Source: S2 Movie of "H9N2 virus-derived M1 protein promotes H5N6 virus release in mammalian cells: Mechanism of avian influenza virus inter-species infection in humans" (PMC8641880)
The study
The authors compare the influenza matrix protein M1 from two avian virus origins (H9N2 or H5N1), each combined with H5N6 hemagglutinin (HA), and ask how M1, HA and the host protein GNB1 behave in mammalian cells. Cells are transfected with plasmids; no whole virus is present in this movie.

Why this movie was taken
It is a live light-sheet recording of human lung A549 cells expressing tagged HA (BFP-HA, blue), M1 (eGFP-M1, green) and GNB1 (mCherry-GNB1, red). Overlapping green and red look yellow; all three together look whitish. In related recordings the plasma membrane was also stained with a far-red dye; whether it is shown here is not stated. The caption does not say which M1 origin was used. Single merged panel, described as one stack (z 0 to 50 µm, 0.5 µm steps). Scale bar 2 µm. A white box and printed text mark the region the authors point to, at what they call the apical membrane. No clock is printed and the frame interval is not given.

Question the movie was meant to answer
Where are the three tagged proteins, and what happens over time at the cell membrane, especially in the boxed region?

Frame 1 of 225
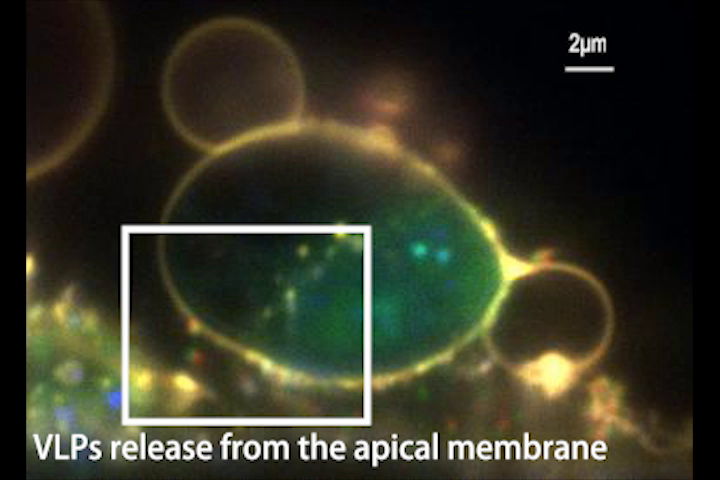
Influenza particles assemble at the plasma membrane, and this experiment tests whether HA, M1 and the host protein GNB1 meet there and leave in virus-like particles (VLPs). In infected cells, HA travels through the ER and Golgi to the apical surface, while M1, made in the cytosol, lines the inner leaflet and helps bend it into buds. GNB1, a G-protein beta subunit, is normally anchored at that same leaflet through its gamma partner; the study asks whether it helps M1 get there.

Here the A549 cell, or a giant bleb from one, is a smooth oval about 14 µm long. M1 and GNB1 signals overlap along its rim, placing both at or near the membrane, though unevenly. M1 also fills part of the interior, and two internal spots carry HA with M1, perhaps vesicles or aggregates. A loose row of puncta crosses the boxed region, and small mixed-signal spots sit on the nearby rim.

The attached spheres, about 5–6 µm wide, have GNB1-rich rims but little internal M1. They are far too large to be VLPs (roughly 100 nm) and resemble blebs, so the cell is probably stressed. Single VLPs would be unresolved spots, and this frame alone cannot show release.

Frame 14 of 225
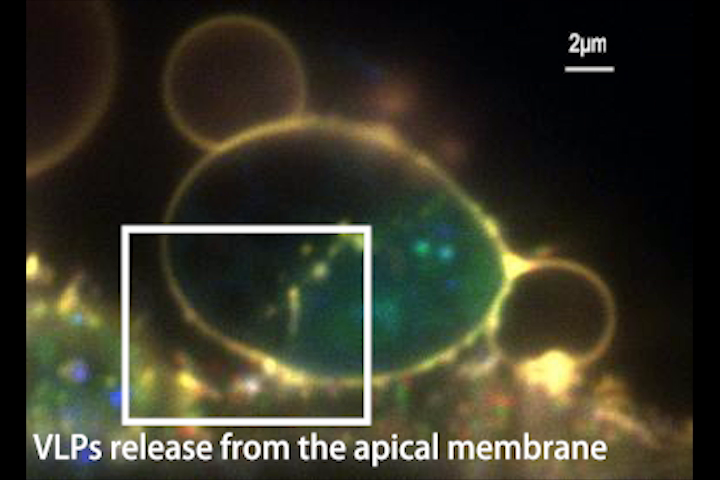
The large membranes change very little while small particles around them move or change. The oval cell and its attached spheres differ by only 1–2% in size, so nothing is being rapidly inflated or pulled back by actomyosin; slow swelling cannot be excluded over so short a stretch. The two internal HA–M1 spots also stay nearly in place, suggesting they are tethered or part of a larger aggregate. The diffuse M1 around them has already begun to fade.

Inside the boxed region, the loose puncta now read as a beaded strand carrying M1 and GNB1. It lies along the border between M1-rich and M1-poor interior. Soluble M1 should even out quickly, so the strand may mark an internal membrane or another barrier; a small focus shift could also make it look more continuous.

Just outside the lower rim, spots present at the start are gone or displaced, and a whitish spot where all three signals overlap is brighter. It could be an HA–M1–GNB1 cluster, but no spot is seen pinching off. Brief single-marker spots nearby may be particles moving between channel exposures, so they do not prove the proteins separated.

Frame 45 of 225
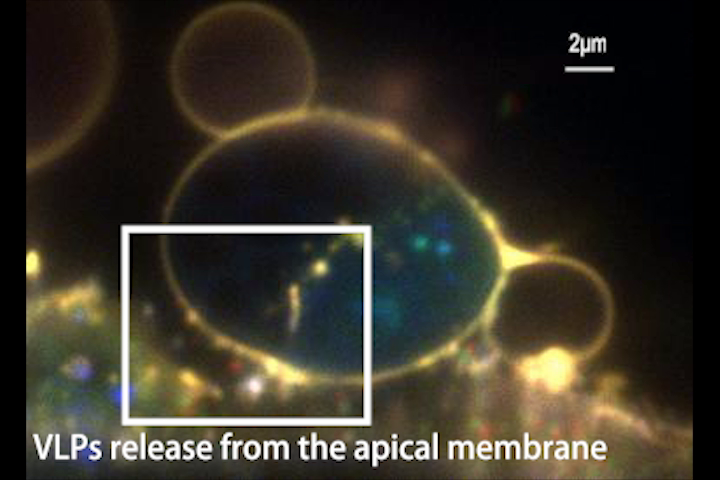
The cell is losing diffuse M1 signal from its interior while M1 at membranes persists. Above the level of the M1-poor side, the haze has dropped by about 40% in displayed brightness, leaving the fainter HA signal to dominate, whereas the right-hand bleb's rim keeps the same M1 signal and the same M1-to-GNB1 ratio as at the start. The M1-poor side does not fill in, so M1 is not simply spreading across, which supports a barrier along the strand. Uniform eGFP bleaching should have dimmed M1 at that rim too, so bleaching alone is a poor fit unless fresh M1 replaces what bleaches there. M1 may be leaking out of this compartment or leaving the imaged layer; no transfer to the rim is visible.

One bead on the strand grows brighter, probably from local M1–GNB1 clustering or a small focus shift. On the outer rim within the box, spots come and go and a few now sit as beads along the membrane. They could be budding sites or particles docking from outside. The nearby HA–M1–GNB1 cluster stays put, as expected if it is tethered. No spot can be followed from the membrane into the medium, so release remains unproven.

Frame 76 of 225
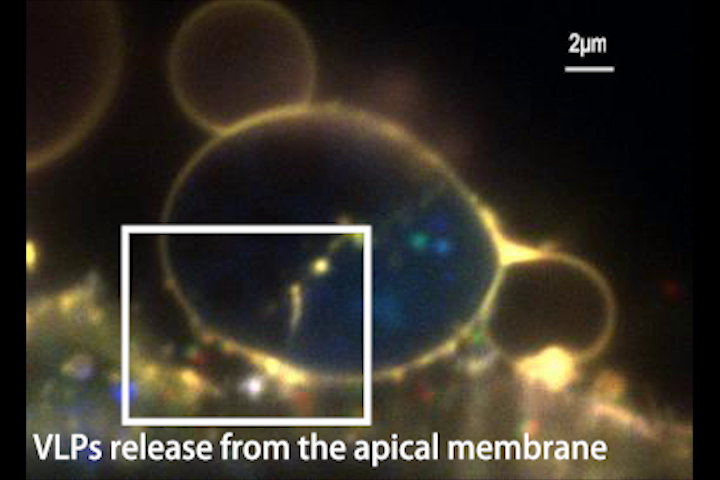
The blebs are slowly enlarging while particles move on their surfaces. The oval's short axis has grown from about 10.8 to 11.5 µm since the start with its length unchanged, and the attached spheres have widened by about 3–5%. Water entry into weakened blebs could do this, although a slow drift in focus could contribute.

On the rim at the left of the boxed region, a bead appears at successively lower positions toward the cluster-rich underside, about 5 µm in all. A docked vesicle or a mobile M1–GNB1 patch could slide like this, but a second bead then occupies the upper position, so different particles touching down in turn are at least as likely.

In the surrounding medium, M1 and GNB1 spots now appear as closely offset pairs, probably single particles carrying both proteins that moved between exposures. Free VLPs or other extracellular vesicles would drift like this, but HA is not evident in them and none can be traced back to a bud.

Diffuse M1 inside the oval is down to about half while HA signal remains. The M1-to-GNB1 ratio at the right-hand bleb's rim still has not fallen, so leakage from the oval's interior now competes with bleaching as an explanation; no interior-to-rim transfer is visible.

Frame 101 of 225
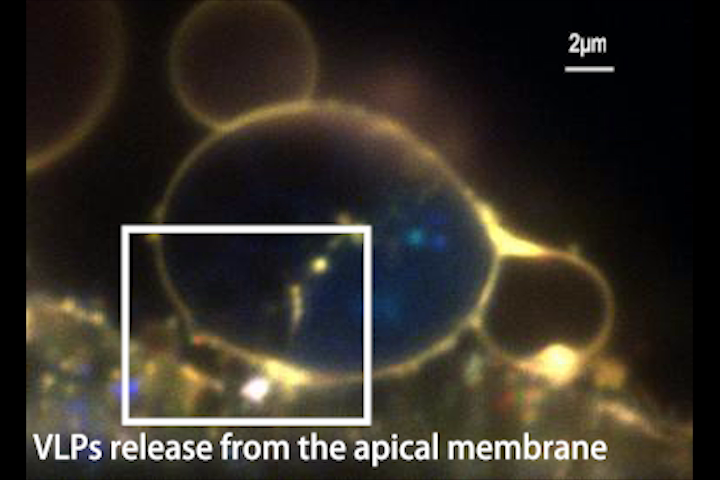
Particles at the surface are repositioning rather than leaving, which fits docking or tethering at least as well as VLP release. The right-hand bleb has carried an M1–GNB1 bump beside its junction with the oval since the start. Now that bump is gone, a blurred pair of M1 and GNB1 signals, offset by motion, appears about 1.2 µm farther out, and a small combined bump then holds that place. The simplest reading is one attached particle jumping along the membrane, though a new particle could have been caught as the old one left.

On the oval's rim, beads now persist higher up, near the upper corner of the boxed region. This weakens my earlier idea of a single bead sliding downward. They could be docked particles or M1–GNB1 patches.

Late in the interval, the oval shifts by a fraction of a micrometre, the adjacent cell material changes outline and the HA–M1–GNB1 cluster brightens. Such abrupt, shared changes suggest movement or refocusing rather than new assembly. The internal HA–M1 spots keep losing M1 relative to HA, as the haze around them does. No bud is seen detaching.

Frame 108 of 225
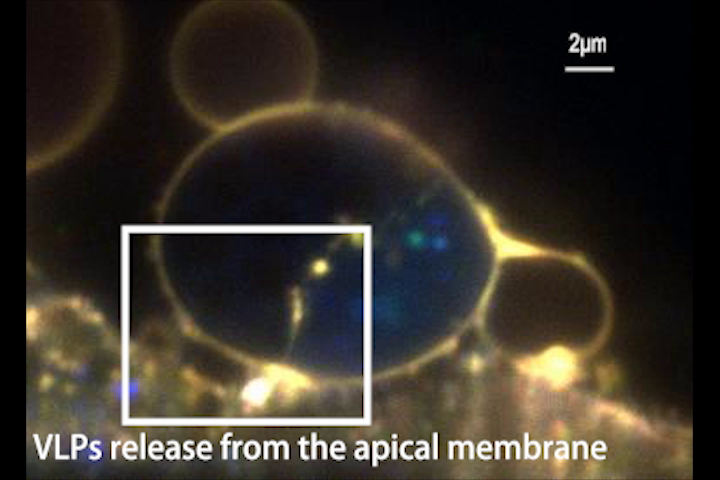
The cell material beneath the oval keeps shifting, while the oval barely moves. The neighbouring surface is rounder on the left, and the bright M1–GNB1 mass under the right-hand bleb broadens toward it. Several spots sharpen or blur together, so movement or refocusing explains this better than new assembly.

The M1–GNB1 strand now reaches the lower rim as a thin line, and fainter fragments continue its path toward the upper rim. This strengthens the case for a membrane dividing the interior, perhaps a fold or the contact between two fused-looking blebs, which would explain why HA and M1 stay on one side.

The bump on the right-hand bleb flattens and sits a few tenths of a micrometre farther along, so it may be sliding along the membrane rather than fixed in place, as I suggested earlier. One internal HA–M1 spot now looks richer in M1, so bleaching alone cannot explain those spots. The three-protein cluster abuts the rim's M1–GNB1 patch, but nothing detaches.

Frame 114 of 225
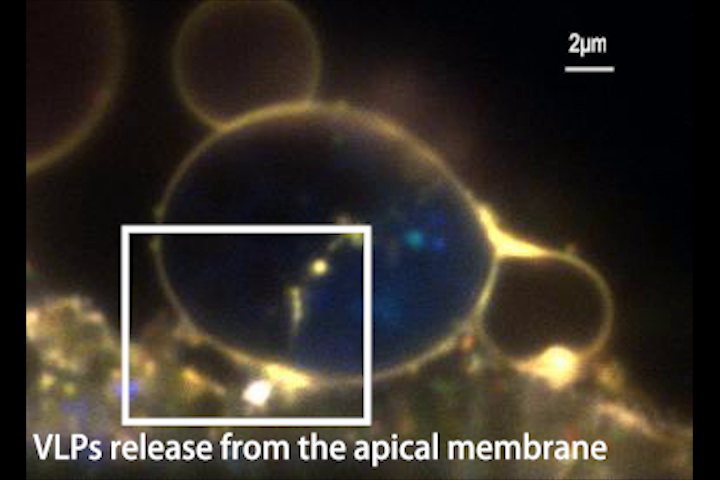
Small particles at the cell surface are still rearranging around large membranes that change only slowly. Nothing changes until the last frame, when everything updates together, because the movie repeats each recorded time point for several frames. Abruptness alone therefore says little about speed. Still, this update partly undoes the previous one: the oval's interior and lower rim look more like they did two recorded points ago, as expected if the focal plane wavers back and forth. The neighbouring cell at the left continues to brighten, probably by rising into this plane.

On the right-hand bleb, the flattened bump again stands out from the rim, slightly back toward the oval. That weakens steady sliding and fits a loosely tethered particle jiggling, or a membrane protrusion tilting in and out of focus. In the cleft between oval and bleb, a whitish spot gives way to a GNB1-rich spot nearer the membrane, with a dimmer one below; whether it moved or was replaced is unclear.

The internal HA–M1 spots shift back toward HA, so last interval's M1 gain was probably a focus fluctuation on top of a gradual M1 loss. The central strand and three-protein cluster persist, but the strand's faint continuation toward the upper rim fades, leaving a complete partition unproven. No particle visibly detaches.

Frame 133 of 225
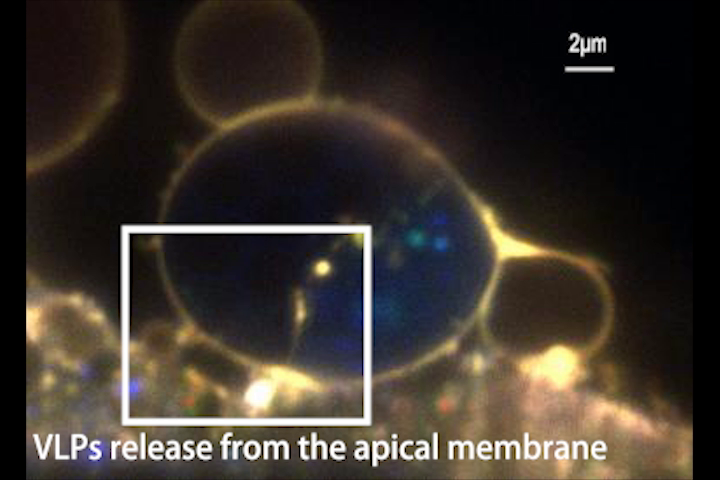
The surface particles remain mobile on slowly enlarging blebs. On the right-hand bleb, the bump flattens, then appears as a GNB1-weighted, tapered feature about 1 µm farther from the oval. This revives sliding of a loosely attached particle, although a tilting membrane protrusion or a second particle would look similar. Beyond this bleb, an offset M1–GNB1 pair appears, shifts and disappears, as a drifting particle would; it cannot be traced to a bud.

The strand again reaches the lower rim as a thin line, and faint spots resume its path toward the upper rim. One internal spot regains M1 alongside HA at the same moment. The same combination appeared at frame 108, so the imaged plane has probably swung back to the same depth. That favours an internal membrane moving through focus, though a complete partition is still unproven, and it means the spots' brief M1 gains need not reflect real recruitment.

Within the box, a round body about 1.5 µm wide becomes clearer beside the oval. It is probably a small bleb, far too large for a VLP. The three-protein cluster stays against the rim, with no visible release.

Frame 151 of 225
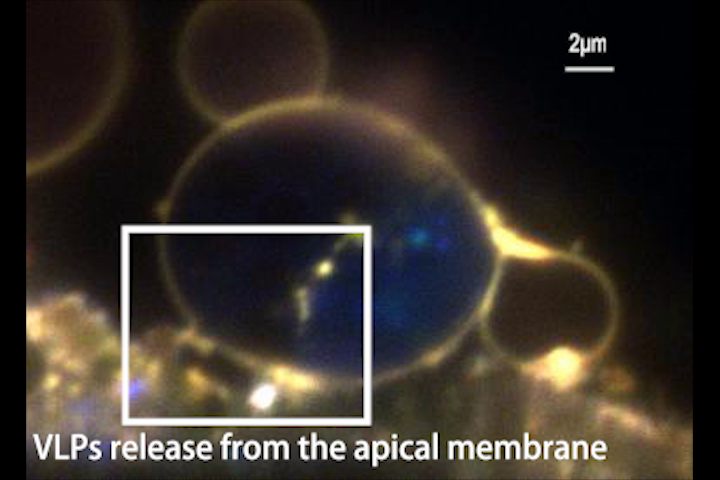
The membranes are shifting slightly together, while particles stay associated with their surfaces. On the right-hand bleb, the feature returns about 1 µm toward the oval, then holds that place as it changes from a low GNB1-weighted bump to a thin spike standing off the rim. This argues against the steady sliding I revived last time. A protrusion or tethered particle swinging about an anchor now fits better, although particle exchange remains possible. On the oval's opposite rim, just above the box, a bead also persists, as a docked particle or M1–GNB1 patch would.

Late in the interval, the blebs shift slightly, the strand's brightest bead and thin lower end fade, and the internal HA–M1 spots dim or change ratio. Such shared change suggests movement through focus, not disassembly.

In the box, the three-protein cluster looks more compact and less joined to the rim patch. It stays beside the cell and was never seen budding, so this is not evidence of VLP release.

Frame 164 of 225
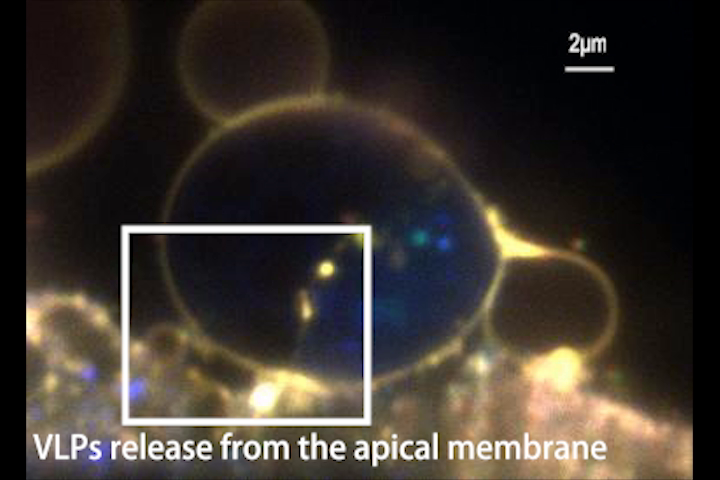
A particle on the right-hand bleb now looks only loosely held and may be coming away. The spike sinks to a low bump, then reappears at nearly the same place as an offset M1–GNB1 pair, with a narrow gap between it and the rim. That offset means it moved between exposures, which fits a tethered particle better than a stiff protrusion. This is the nearest thing to detachment so far, but a particle or bump has sat on this part of the bleb throughout, its growth from the membrane was never seen, HA is not evident, and another particle could be passing. It could be undocking rather than budding.

The persistent bead on the oval's opposite rim is also gone, without a visible departure. Other M1–GNB1 pairs appear briefly in the medium and below the oval.

Late in the interval, the small round bodies beside the oval, the internal HA-rich spots and the strand's thin lower end sharpen together, suggesting movement through focus. The three-protein cluster again merges with the rim patch, so its earlier apparent separation was not release.

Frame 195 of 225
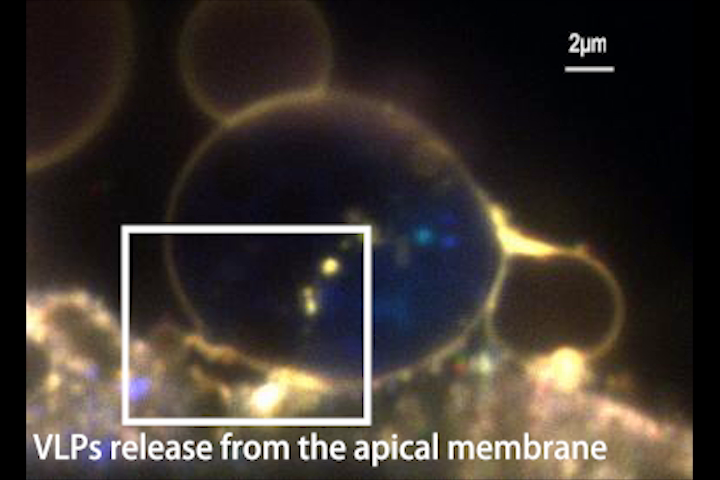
The particle on the right-hand bleb did not escape, which weakens my suggestion that it was coming away. It stays separated from the rim briefly, then an M1–GNB1 bump sits on the membrane nearer the oval, rises slightly and ends as an offset pair at the rim. A tethered or repeatedly docking particle fits best, though one particle could have replaced another.

On the oval's opposite rim a bead reappears, then one is seen about 1.5 µm higher, then none. This could be a particle rolling along the surface or two brief dockings, and no departure is visible. The oval itself keeps rounding, its short axis reaching about 12.6 µm, as slow swelling would produce.

In the box, separate beads beside the lower rim give way to a thicker M1–GNB1 ridge, and the small round body blurs. The three-protein cluster stays as bright as the display allows but merges further with the rim patch. The strand's lower bead splits into two and its thin end fades. Because the blebs also shift by about 0.2–0.3 µm, membrane movement through focus explains the ridge and bead changes more simply than protein recruitment or VLP release.

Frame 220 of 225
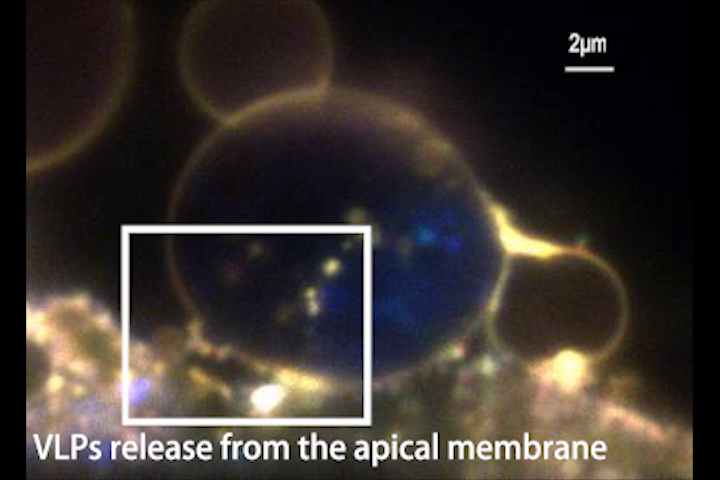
The internal M1–GNB1 puncta now look like part of a population spread through the depth of the oval. Faint, blurred puncta can be made out in the M1-poor side from about the middle of the interval, and they sharpen together at the last step, while the strand's beads dim and the blebs shift slightly. Movement through focus explains this better than sudden assembly. It also weakens my reading of the strand as a membrane partition, although the HA haze still ends along it.

On the right-hand bleb, a particle alternates between a bump on the rim and offset M1 and GNB1 spots just beyond it. At the end its GNB1 signal is at the rim and its M1 signal just outside, so it is still moving between exposures. Staying within about 1 µm again favours a tether or repeated docking, though exchange of particles remains possible.

In the box, the three-protein cluster sharpens and separates from the rim patch, while the ridge breaks into beads. The cluster's change comes with that final step and it stays in place, so this does not show VLP release.

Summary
Influenza particle assembly needs HA and M1 to meet at the plasma membrane; GNB1 was tested as a possible host helper there. No clock or frame interval is given, and the 225 frames hold only 36 different images, so times are frame numbers.

At frame 1, M1 and GNB1 line the rim of the oval cell or giant bleb and its attached blebs. Diffuse M1 also fills one side of the oval's interior. About half of that M1 signal is lost by frame 76 and about two-thirds by frame 220, while the HA haze stays level or rises slightly. Rim M1 and GNB1 fade together, strongly on top of the oval and little on the right-hand bleb.

M1–GNB1 puncta read as a strand from frame 14, then as scattered beads by frame 220. A three-protein cluster beneath the oval is visible by frame 14 and much larger from frame 108. A particle or bump sits on the right-hand bleb throughout; it shifts about 1.2 µm outward near frame 83, then alternates between bump, spike and offset pair.

The oval rounds steadily: its short axis grows from about 10.8 to 12.5 µm at constant length, and the attached spheres widen by several percent. This looks like slow swelling, although focus drift may contribute. The neighbouring cell at the left brightens from about frame 108, probably by rising into the plane. Shared back-and-forth changes from frame 89 on point to focus wavering.

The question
The movie answers this partly. It shows location fairly well: M1 and GNB1 overlap at the rims throughout (frames 1–220), although light microscopy cannot prove binding. HA is mostly inside the oval and in the cluster, and is not clear along the rim.

The printed claim of VLP release is not demonstrated. In the box, rim beads come and go, and the three-protein cluster gains signal but stays beside the membrane (frames 76, 114, 151, 220); much of its gain comes with changes in focus. The closest approach to detachment, near frame 164, is outside the box, lacks evident HA, and is followed by a particle back at the rim. No bud is followed into the medium, and single VLPs are below resolution. Apical identity cannot be checked here.

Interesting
1. Diffuse M1 halves while HA haze and the M1-to-GNB1 ratio at the right-hand bleb's rim hold (frames 1–76). Uniform eGFP bleaching predicts a fall at that rim, and blue proteins are themselves known for rapid bleaching (PMC3234270). Leakage from a damaged, swelling oval fits both observations, but rim M1 could be replenished and the display scaling is unknown. Confidence is moderate that bleaching is not the whole cause. Test with a membrane-impermeant dye, reduced illumination and an eGFP-only control.

2. HA and early M1 fill only one side of the oval, with a border near the puncta. This could reflect a partition, overlapping compartments or trapped organelles. I am confident of the asymmetry but not its cause. Test with full z-stacks, membrane and ER dyes, and photobleaching across the border.

3. M1–GNB1 signal is concentrated where the oval joins the right-hand bleb. This patch lengthens along the bleb from about 2.1 to 2.8 µm while thinning, so most of the change is spreading rather than gain. The proteins may favour curved or tightly apposed membranes, or two membranes may simply overlap as the blebs swell. Confidence in recruitment is low. Test by normalising to a membrane dye, comparing M1 membrane-binding mutants and GNB1 knockdown, and using correlative electron microscopy.

